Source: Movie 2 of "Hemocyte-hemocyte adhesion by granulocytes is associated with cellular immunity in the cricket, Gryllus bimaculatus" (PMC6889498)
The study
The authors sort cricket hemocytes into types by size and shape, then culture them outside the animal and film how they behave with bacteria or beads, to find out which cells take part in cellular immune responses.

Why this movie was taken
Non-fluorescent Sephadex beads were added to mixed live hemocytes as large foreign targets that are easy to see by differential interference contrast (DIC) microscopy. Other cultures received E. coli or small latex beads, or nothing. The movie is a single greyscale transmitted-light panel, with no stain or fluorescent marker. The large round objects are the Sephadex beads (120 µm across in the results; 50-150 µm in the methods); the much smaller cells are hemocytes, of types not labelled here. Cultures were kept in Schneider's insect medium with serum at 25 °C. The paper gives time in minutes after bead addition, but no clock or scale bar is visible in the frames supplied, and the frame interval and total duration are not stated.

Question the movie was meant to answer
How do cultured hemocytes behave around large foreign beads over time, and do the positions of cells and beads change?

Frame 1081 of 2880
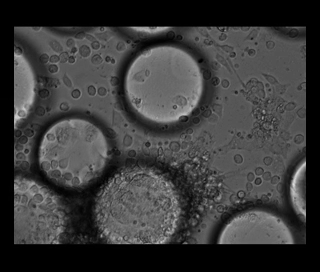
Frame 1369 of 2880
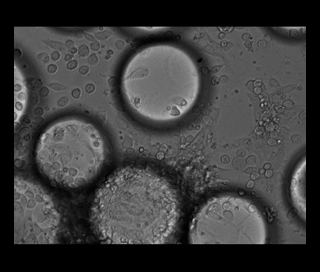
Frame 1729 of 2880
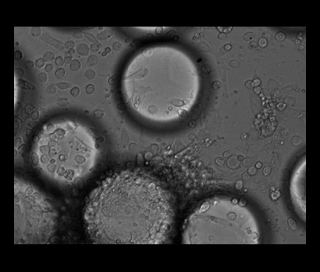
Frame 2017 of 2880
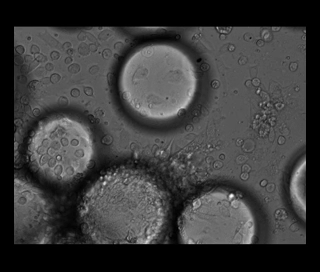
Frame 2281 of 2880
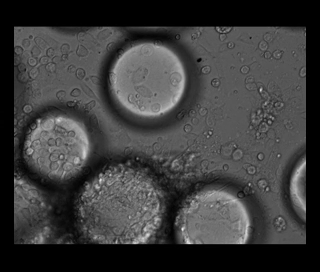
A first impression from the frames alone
The granular 'coat' patch on the smaller bead stays on the dish while the bead slides across it. Seen: the patch keeps nearly the same place in the fixed close-up for about 1500 frames. Over that time the bead centre moves by roughly three quarters of a bead radius, so the patch goes from one side of the centre to the other. It changes texture (spread, compact, ring-like) but does not travel with the bead. Inference: it is a flattened or granular hemocyte on the dish, not an early capsule on this bead. This weakens notes 3 and 5, which used such patches as evidence that encapsulation was spreading to a third bead. A large sphere over a cell layer can look coated when it is not, so apparent coverage in this kind of movie needs a co-motion test.

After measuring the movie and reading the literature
Some cells 'on' beads probably stay on the dish
A grainy cricket blood cell that seems to sit on a gel bead stays nearly still while the bead moves away, so it is probably on the dish under the bead rather than coating it, although a rolling bead could give the same track.

When insect blood cells meet an object too big to swallow, they stick to it and build a capsule. Cells seen through a bead are easily read as the start of that coat. The first reader noticed one grainy patch that did not travel with its bead.

That observation holds for the one patch described. Between frames 821 and 2381 the small bead (SP1) moves 23.9 pixels left, about three quarters of its radius; the patch moves 2.4 left and 4.0 up, from one side of the centre to the other. The kymograph and updated tracks agree. Frames are distinct and a dish speck is still.

What it means is less certain. No z-stack exists, so the cell's height is untested. And the decisive-looking test partly fails: a cell stuck to a sliding bead is excluded (12.6 pixel error), but one stuck under a rolling bead is not, because points near the contact hardly move. For the patch, rolling fits x better (1.5-1.9 pixels) than perfect immobility (3.4).

Neighbouring features point to the dish. All four features I chose, under two beads, reject rigid motion with the bead. Dots under SP1 fit immobility (1.1 pixels) better than rolling (2.2-2.9). A spread cell under the upper bead, SP5, does too (0.95 against 1.3-2.05) while the bead moves 25 pixels; a pale cell agrees only weakly (tiles). The patch is the exception. It also entered across the rim in focus with dish cells. The tracker can detect co-motion: in the coated bead SP2, 10 of 13 central sites follow the bead late, though 0 of 13 do so at frames 1001-1501.

Some measurements went the other way. A grid analysis gave SP1 slopes up to 0.86, templates that were never updated were lost, and the patch changes texture, so its identity rests on continuity. I infer a crawling, granulocyte-like cell on the dish or touching both surfaces, about 70% likely. Cell type, adhesion and the force on the beads are untested.

The paper calls SP1 completely surrounded only at 48 minutes and does not clearly point to this patch. That later claim is untouched. The three other movies show no Sephadex beads in the frames viewed. The nearest paper opened, a silkworm bead assay in agarose-treated plates, makes the issue ordinary. What remains is a measured example and the caution that simple co-motion misleads when spheres may roll.

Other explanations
1. Stuck to the lower face of SP1 while the bead rolls: about 22%. For: better x fit to the patch, predicted end (59.5-60.8, 134.6) v observed (61, 130.3). Against: y misfit of about 4 px at the end, in-focus entry at the rim, dots under the same bead and a cell under SP5 fit dish-fixed better.
2. Stuck to a sliding bead: under 2% (12.6 px RMS, about 21 px end error).
3. Several cells in turn for part of the interval: about 15%, overlapping the others. For: the fixed template is lost, texture changes, a second granular cell at upper right leaves by about 1121. Against: left patch continuous in checks.
4. Drift, splice or optical artefact: under 2% (speck fixed, frames distinct).
5. One cell touching both bead and dish: not excluded.

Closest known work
Nearest opened: PMC7911669, silkworm hemocytes and agarose beads in vitro, in plates treated with 1% agarose, scored at 6 h. Same: bead encapsulation assay. Differs: no moving-bead tracking in the passages read. That the agarose limits sticking to the plate is my background knowledge, not stated there. Also opened: PMC6889498 (source). Not opened, listing only: PMC13116936, PMC11140058, PMC6281880, PMC7835802. Six title/abstract searches returned no co-motion test of bead coverage. Left as new: the measured example under two moving beads, and the calculation that co-motion cannot separate dish-bound from rolling-bead-bound cells near the contact point.

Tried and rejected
A check returned no output and was rebuilt. Grid comparison of texture and bead motion: intermediate slopes for all beads, contaminated by rim shading and crawling. For SP1 it went against a pure dish reading in places: 0.80-0.86 at frames 1000-1700 and 0.32-0.45 after 2300; SP5 slopes 0.26-0.89 overall, though 0.00 near the centre after 1700. Never-updated templates jumped to neighbouring structures for most features (2D RMS 3-8 px) and are not used; for the pale SP5 cell that run favoured rolling (3.6-4.2) over dish (6.2). Automatic tracking of the pale cell is unstable: x 136 at frame 2201 in a check; tiles show about 146.6. It also shifts about 4-6 px in y. Patch positions are eye-read, error about 1-2 px.

